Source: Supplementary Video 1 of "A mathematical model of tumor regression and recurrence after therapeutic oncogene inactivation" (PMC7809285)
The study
The authors build a mathematical model of how MYC-driven mouse T-cell acute lymphoblastic leukaemia (T-ALL) grows, shrinks and returns when MYC is switched off with doxycycline. They also test what transferred natural killer (NK) cells do to the tumour in immune-deficient NSG mice.

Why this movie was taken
It is intravital multiphoton imaging, through a dorsal skinfold chamber in a live NSG mouse, of NK cells and tumour cells together. Red: mCherry, from NK cells isolated from CAG-mCherry mice and transferred 3 days before the tumour cells. Green: GFP, labelling T-ALL cells (line 4188) transplanted into the chamber; imaging was 4 days later. No doxycycline is mentioned for this experiment. Single panel, 10x water-immersion objective. The caption gives only the video number; the frames look like a time-lapse of one field, but the paper also has a 3D view, so this is not certain. No clock or scale bar is visible in the frames supplied; frame interval not stated.

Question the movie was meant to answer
How do NK cells and T-ALL cells behave relative to each other in the living tumour?

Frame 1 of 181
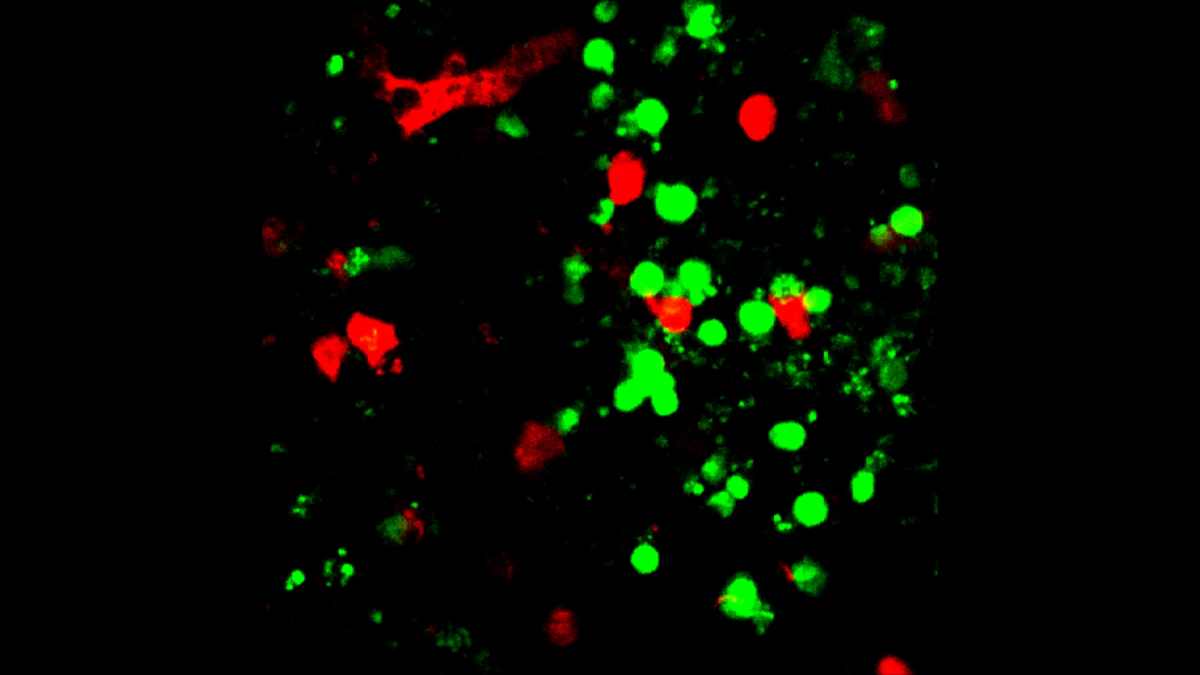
Transferred NK cells and T-ALL cells share living skin here, in a mouse that lacks its own T, B and NK cells, so the transferred cells largely stand in for the missing lymphocyte defence. From other work, an NK cell samples a target by touch and weighs activating against inhibitory receptor signals. If activation wins, it forms a synapse and releases perforin and granzymes, and the target dies by apoptosis over minutes to hours. The movie can test whether NK cells patrol, hold on to leukaemia cells, or kill them.

Four days after transplantation, the leukaemia is a scatter of mostly single, round GFP cells with a few tight clusters, not a packed mass. At least two mCherry cells are wedged against several T-ALL cells at once, while others stand apart. Overlapping signal at these contacts could be membranes pressed together or cells at different depths. Small GFP particles lie around intact cells, probably fragments of dead leukaemia cells, but one frame cannot say whether NK cells killed them.

One mCherry structure is long, branched and far larger than a lymphocyte. CAG is active in nearly all cell types, so it may be a co-transferred myeloid cell or several cells joined, and mCherry alone does not prove NK identity.

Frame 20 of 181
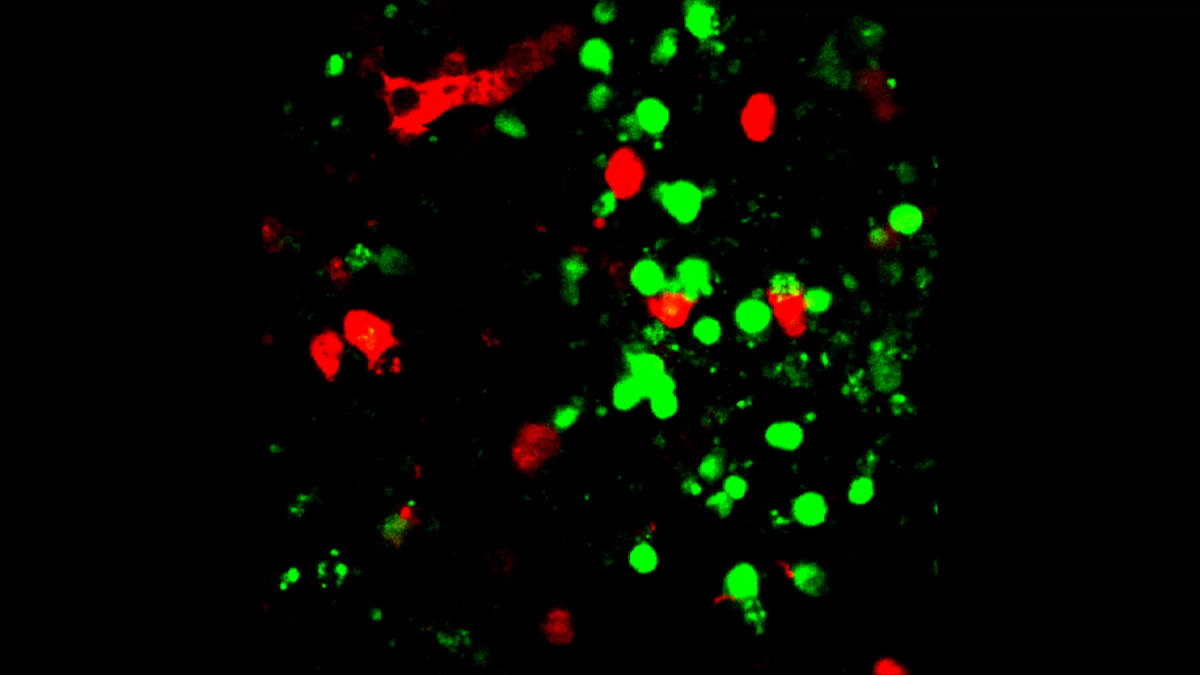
The NK cells are holding their contacts rather than patrolling. The two mCherry cells wedged among T-ALL cells keep the same partners, changing only in outline, and the isolated mCherry cells barely move. Because the same cells stay in view while individual shapes change, this is most likely a time-lapse rather than a walk through depth. Stable contact fits a synapse, but also simple confinement or inhibited NK cells. No contacted leukaemia cell collapses or loses its GFP, so holding has not visibly become killing.

The T-ALL cells are alive enough to remodel. One near the upper mCherry cell goes from round to angular and extends short protrusions, probably by actin-driven probing. Another, beside a thin mCherry process, progressively draws its body into an egg shape and shifts away, leaving a granular tail. That could be a crawling cell's trailing uropod or early shedding of fragments; if its body keeps its GFP and keeps moving, crawling becomes likelier.

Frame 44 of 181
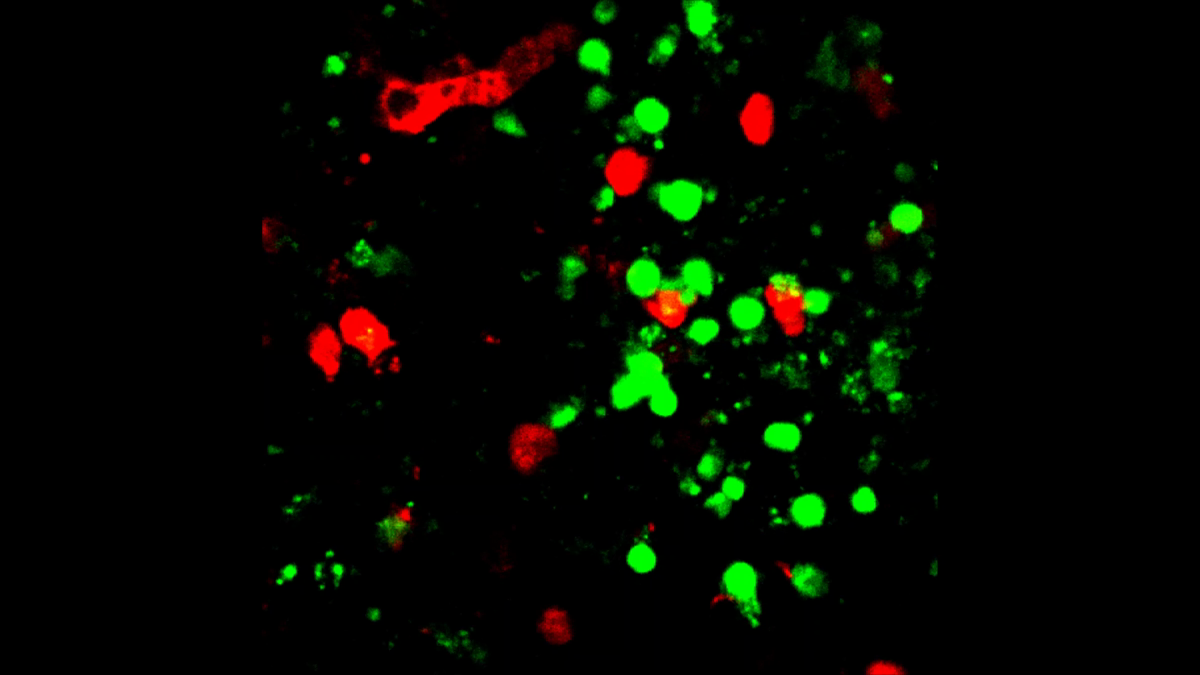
The left NK-like cell is drawing in, or being poked by, a piece of its leukaemia neighbour. A knob on the underside of the upper-right T-ALL cell, already there at the start, narrows at its neck as that cell rounds up, and sinks into a pocket at the mCherry cell's edge with a thin mCherry rim outside it. This could be a bleb, a protrusion, or a piece being pulled away by trogocytosis; the pocket makes mere overlap in depth less likely. The right mCherry cell becomes lobed and spreads up alongside a GFP cap that was already granular, so it may be handling debris rather than making a new kill.

No contacted leukaemia cell visibly dies. Not every contact lasts: a dim mCherry cell away from the main tumour area parts from a granular GFP body and fades, by moving off or sinking out of focus. The tailed cell keeps its GFP but barely advances, and its beaded tail becomes smoother. That weakens both my crawling idea and the idea of disintegration. A different T-ALL cell rounds up and separates from granular material, suggesting detachment or limited motility.

The large mCherry structure retracts its pointed tips around an enlarging dark hollow. This active reshaping fits a macrophage-like cell with a vacuole, though its identity remains a guess.

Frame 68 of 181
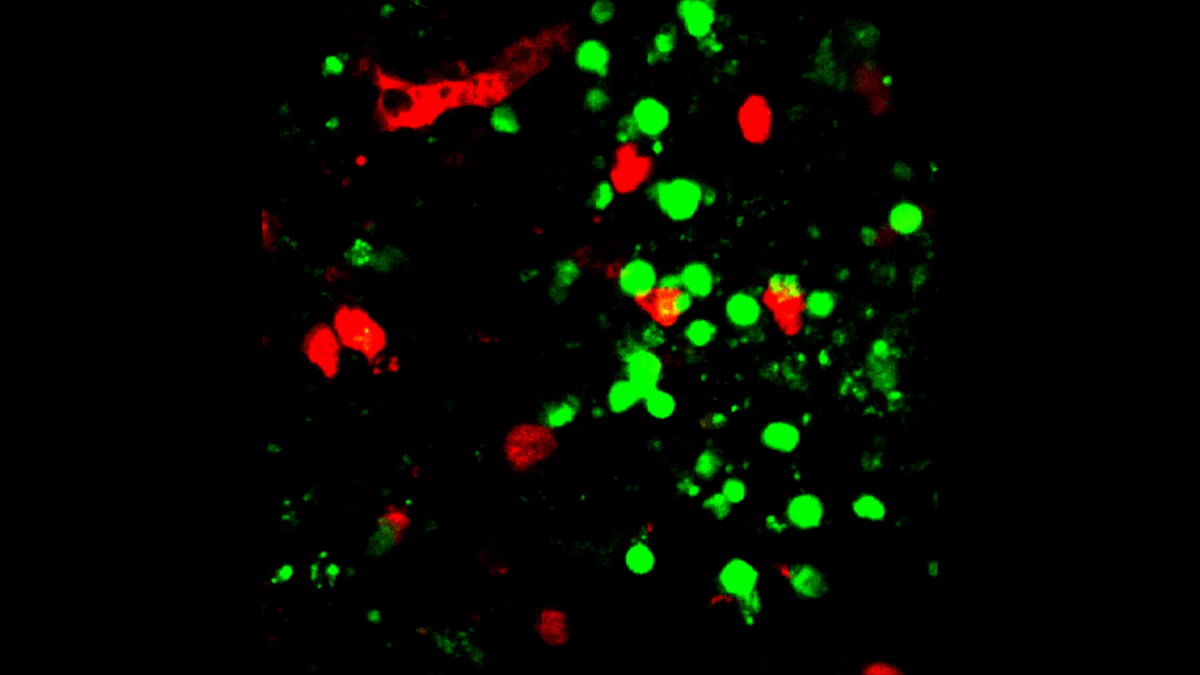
The left engaged cell now holds a piece of leukaemia cell that has come loose from its source. The knob loses its neck to the upper-right T-ALL cell and becomes a separate, rounder body about 0.6 of a T-ALL diameter wide, still lodged at the mCherry cell's edge, while the T-ALL cell it came from stays round and bright. A shed bleb or trogocytosis could do this, although the piece is large for a membrane nibble. A dim GFP patch has also been growing within the mCherry cell's core, unlike an isolated mCherry cell; it may be leukaemia material taken up earlier or a cell lying beneath. The cell keeps its partners and spreads toward the upper-left T-ALL cell.

The other mCherry cells remodel without patrolling. A round one near the upper T-ALL cells narrows and pushes out a blunt lobe late in the interval without leaving its place, probably actin-driven polarisation. The T-ALL cell beside the right engaged cell rounds up and shifts slightly away with its GFP intact, so contact can loosen without visible killing.

Leukaemia cells also reshape without an mCherry neighbour: one at the cluster's edge gradually stretches into an oval, so shape change alone is no sign of attack. The tailed cell broadens in place, further weakening crawling.

The large mCherry structure re-extends a pointed tip, so its earlier retraction was reversible.

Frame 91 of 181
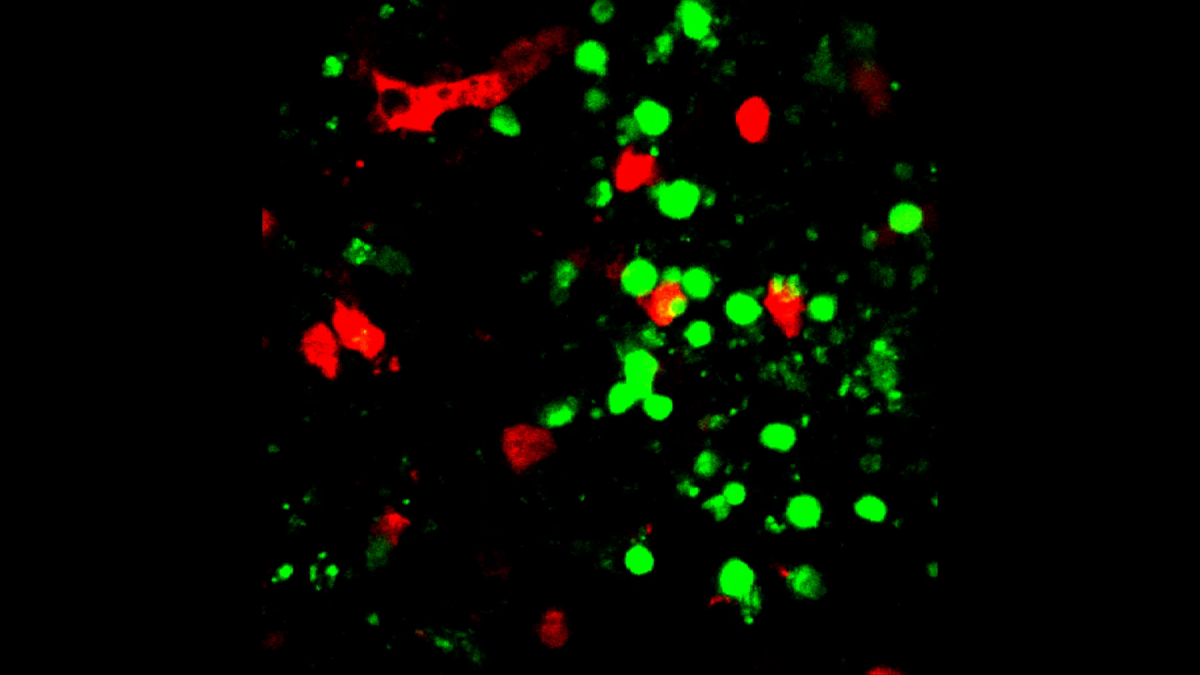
The left engaged mCherry cell now seems to be wrapping the small GFP body it has held since earlier. The body sat at the cell's edge and jutted out; the mCherry cell has gradually become rounder, and mCherry now borders the body on nearly all sides. This looks more like engulfment of a leukaemia fragment than a synapse with a live target, although a body lying above or below the cell could look similar. If it is uptake, this cell may be a macrophage-like phagocyte rather than an NK cell. The right engaged cell extends a tip along its granular GFP cap, which divides more clearly into lobes, again consistent with handling debris.

The upper mCherry cell pulls in its blunt lobe, broadens and extends toward the T-ALL cell below it, so it changes direction without really travelling. The intact T-ALL neighbours stay round and keep their GFP, so there is still no visible killing.

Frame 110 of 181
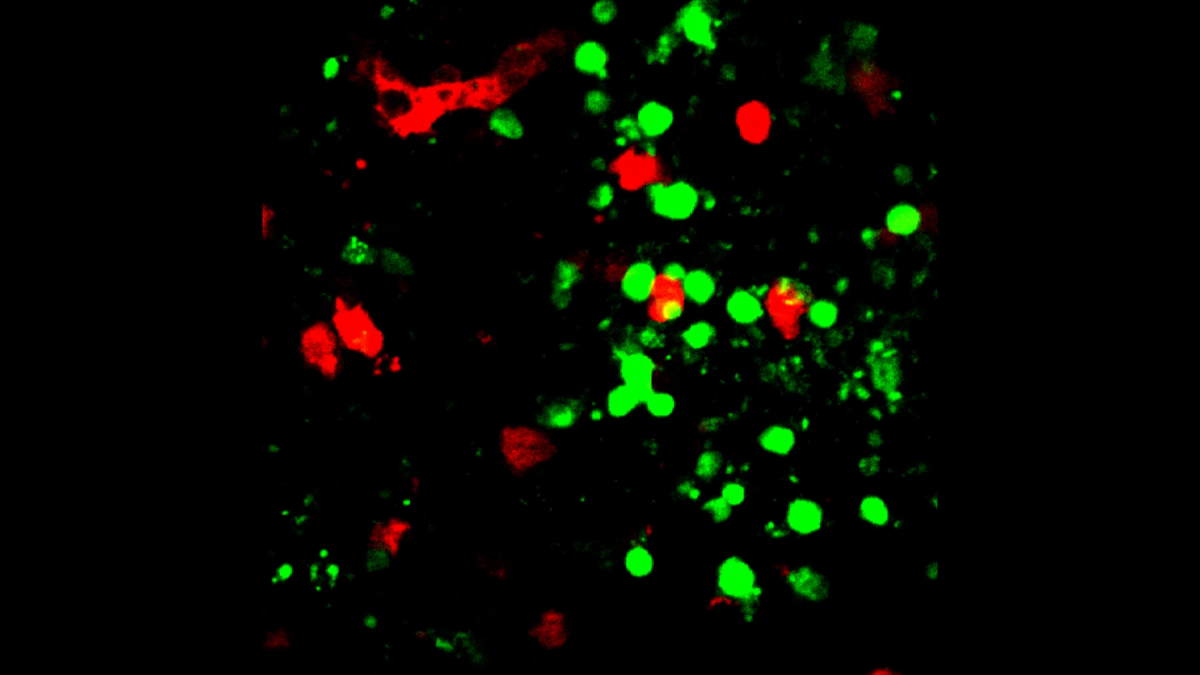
The left engaged mCherry cell slides around its GFP body rather than carrying it away. It withdraws its side extension, lengthens and slots between the two upper T-ALL cells, so its bulk shifts upward; relative to fixed neighbours the body moves only about a fifth of its own diameter, the opposite way. That leaves the body at the cell's lower end with more mCherry over it. Deeper wrapping fits, but so does a cell flowing past a fragment stuck to its surface. The body's GFP does not visibly dim, although it is close to the brightness limit, so there is no sign of an acid compartment. The dimmer GFP patch in the cell's core does fade, through digestion or a change in depth.

The right engaged cell spreads up through its granular GFP cap, whose bright lobes fade to dimmer material and thin overlapping streaks. It may be internalising debris: GFP, unlike mCherry, is quenched in acid lysosomes [PMC6961211]. Movement out of focus could also explain this. A few small GFP beads appear between this cell and the T-ALL cell on its left, perhaps blebs or loose debris, but that leukaemia cell stays round and bright.

Distant T-ALL cells also turn angular or rounder, as before, and no intact leukaemia cell is visibly killed.

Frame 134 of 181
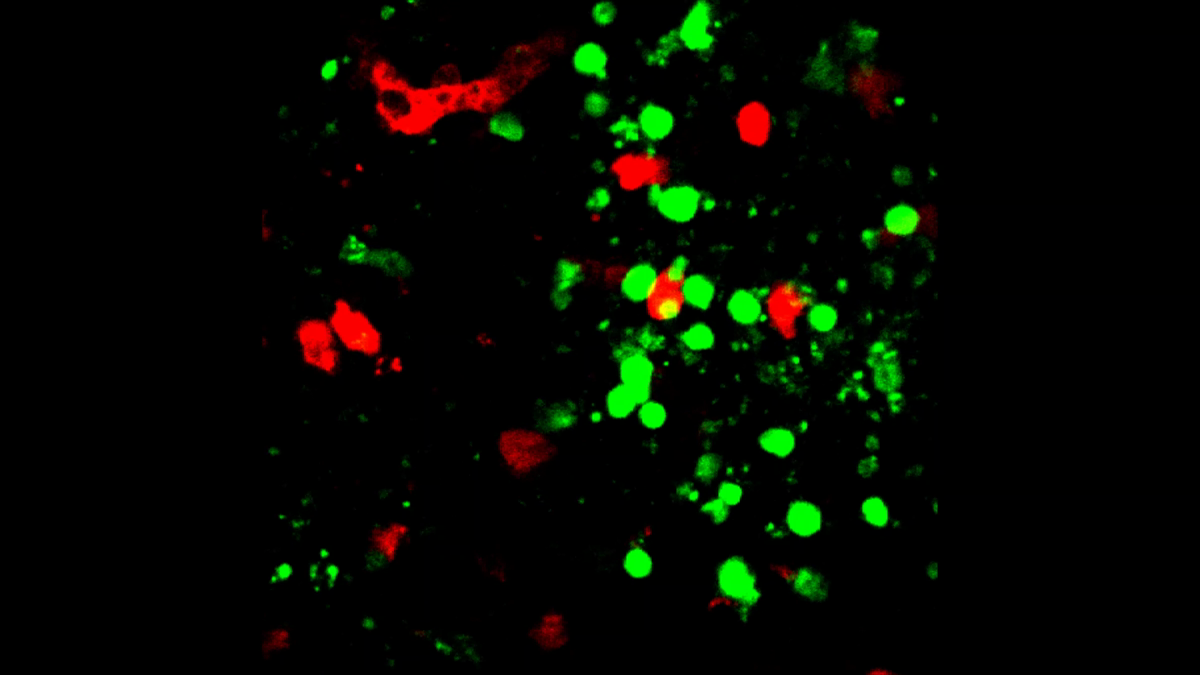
The left engaged mCherry cell now presses on two leukaemia bodies at once. Its mCherry spreads over most of the GFP body at its lower end, which fits further wrapping, yet the body stays put and its GFP does not dim. The cell's upper end sharpens into a tip that pushes between the T-ALL cells. The small GFP body there changes from a round cap to a narrow, upright shape overlapping the tip. This may be squeezing, early engulfment or damage, but no loss of contents shows. The neighbour on its right turns angular and shifts slightly, probably pushed or probing.

The right engaged cell loses roughly 40% of its overlap with GFP, leaving a few streaks and dim granules alongside. That fits continued digestion, though the cell drawing back or drifting in depth could also do it.

The upper mCherry cell flattens sideways, and the T-ALL cell below draws into a rounder body beside a small lobe, perhaps a bleb. In the lower cluster, one T-ALL cell gradually separates late in the interval, still round and bright. No mCherry cell clearly touches it, so this is probably loosened adhesion; the end of a division is possible, but no earlier mitotic stage was evident.

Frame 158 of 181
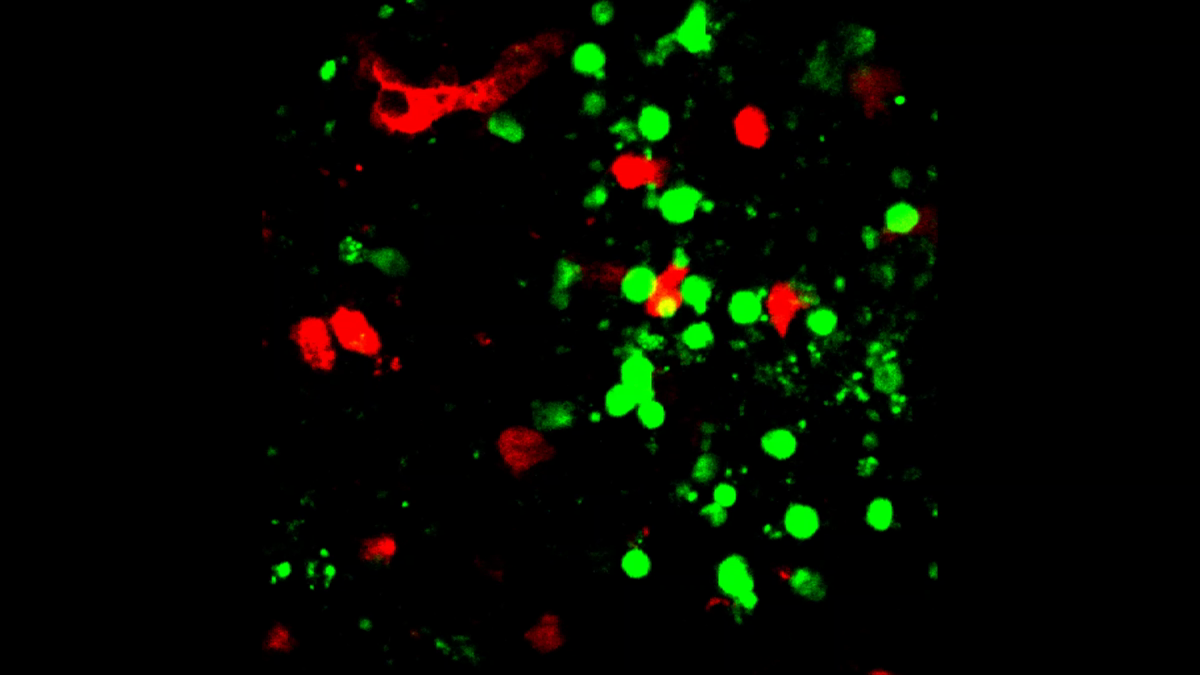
The left engaged mCherry cell is squeezing between its leukaemia partners while the GFP body stays where it was. The cell's middle narrows to a waist and its upper end bends to the right; the wider lower end still covers the body, with more mCherry over it than before. That keeps uptake possible, but the body neither follows the advancing front nor dims, so attachment beneath the cell fits as well. The small GFP body at its tip now overlaps the mCherry much less and sits above it, so early engulfment there looks less likely. The T-ALL cell on its right gradually grows a small lobe on its lower side, a bleb or protrusion, but keeps its GFP.

The right engaged cell draws its lower end into a smooth point and sends a short extension into the remaining GFP granules, consistent with continued debris sampling.

One mCherry cell does travel: away from the main tumour area, at the lower left, it creeps over the place of its dim GFP neighbour as that GFP fades from view. Clearance would look like this, but so would the neighbour sinking out of focus.

The tailed T-ALL cell, beside the thin mCherry process, forms a rounded lobe at its tail end. This could be blebbing or contraction, and its body stays bright. In the lower cluster, the cell I described as separating touches its neighbours again, so that was not lasting detachment. No intact leukaemia cell is visibly killed.

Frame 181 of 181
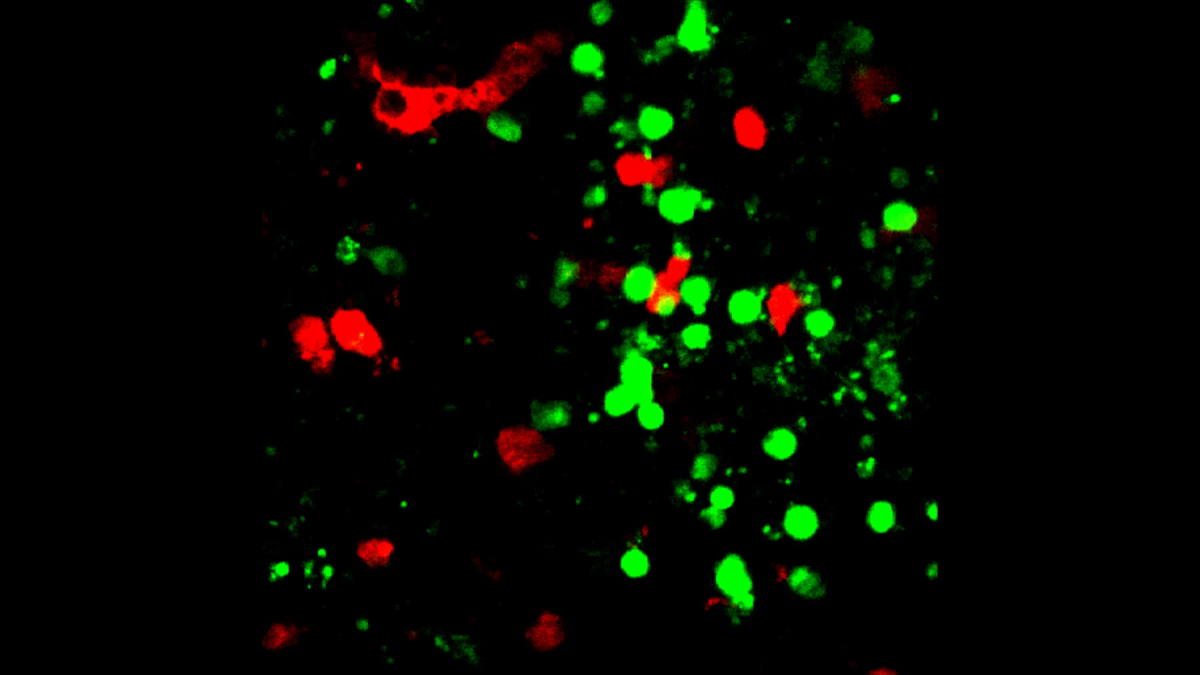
The left engaged mCherry cell is pushing its mass up through the gap between its leukaemia partners: its upper end swells into a rounded knob above the waist, as when a cell squeezes its contents through a constriction. The GFP body does not go with it. It stays in place and undimmed while mCherry thins around it, so it now sits more exposed at the cell's edge. This weakens my uptake reading: digestion should dim GFP rather than remove the mCherry around it. Surface attachment, partial engulfment or overlap in depth are again plausible.

The right engaged cell shortens its extension but still touches a GFP granule, so debris contact continues on a smaller scale. The upper mCherry cell pinches into two lobes, and the left cell of the distant mCherry pair contracts above a granular remnant, perhaps a retracting tail or blebbing. The uppermost T-ALL cell pulls in its side arm and becomes pear-shaped.

Across the movie, mCherry cells hold, probe and perhaps handle debris, but no intact leukaemia cell is visibly killed. Without a known duration, slower killing remains possible.

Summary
Transferred NK cells should find leukaemia cells by touch and, if activation wins, kill them through a synapse. Here, mCherry cells mostly held and reshaped among scattered GFP T-ALL cells and GFP debris. Times are frame numbers because the interval is unknown; the file holds only 31 time points, each shown for about six frames, so fast events could be missed. From frame 1, two mCherry cells were wedged among T-ALL cells. Beside the left one, a knob on a T-ALL cell narrowed at its neck (by 44), came loose (by 68) and was largely surrounded by mCherry (91). The mCherry cell then squeezed upward between its partners (110–181) while the piece stayed behind, undimmed and more exposed by 181. The right one overlapped a granular GFP cap most at 44–68; the overlap roughly halved by 134 and was small by 181. Their main T-ALL neighbours stayed bright.

"Not patrolling" was too broad. A lower-left mCherry cell shifts by about a cell width between 91 and 181 while the dim GFP body beside it disappears. In a companion movie of the same field, apparently taken after a gap, a similar dim GFP body is again beside that cell, so a change in depth is likelier than clearance.

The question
The movie answers partly. mCherry cells and T-ALL cells are close neighbours, and some associations last the whole sequence (1–181). Most mCherry cells reshape in place, while a few shift by up to about a cell width. Contact, the loosened piece and possible debris handling are best shown at 44, 68, 91 and 134; frame 181 argues against completed uptake. I saw no clear killing of an intact leukaemia cell: every bright, full-sized T-ALL cell followed from frame 1 persists to 181. The GFP fragments mostly predate the imaging, so their cause is unknown. In mouse lung, NK contacts were followed by tumour-cell calcium entry after a median of 6 min and caspase activation after 26 min, yet a day after the tumour cells arrived nearly all contacts left them alive [PMC8849286]. Long contact without death is therefore not unusual. NK transfer does slow related MYC-driven lymphoma [PMC7275060], but missing timing, depth, death reporter and NK-free control prevent conclusions here about killing or its rate.

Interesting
First, the left mCherry cell's GFP body starts as part of a bright T-ALL cell that survives its loss (1–68). Afterwards the mCherry cell covers it and then slides on (91–181). In the companion movie a bare GFP body of similar size lies close to that spot, so I favour temporary wrapping or attachment over phagocytosis, with moderate confidence because the gap was not filmed. Trogocytosis or shedding could have produced the piece. Z-stacks, a pH-stable tumour label and NKp46 versus F4/80 staining would distinguish these and test the cell's identity. The large branched mCherry cell closes round, cup-like rings in the companion movie, which fits a macrophage-like cell and shows why identity matters.

Second, a T-ALL cell at the lower right, without a visible mCherry neighbour, rounds up, elongates and ends about 1.5 of its own diameters away after allowing for drift (1, 44, 91, 181). This suggests autonomous migration, with fairly good confidence. 3D tracking with and without NK cells, plus actomyosin or chemokine-receptor inhibition, could test it.

Third, a T-ALL cell beside the large, dimmer mCherry cell below the central cluster brightens to about 85, fades to about 145 and recovers to its starting total GFP by 181; it is bright again in the companion movie. Lost membrane integrity should not reverse, so drifting through focus is likelier than damage. A caspase or calcium reporter with Z-stacks would separate the two in similar cells.

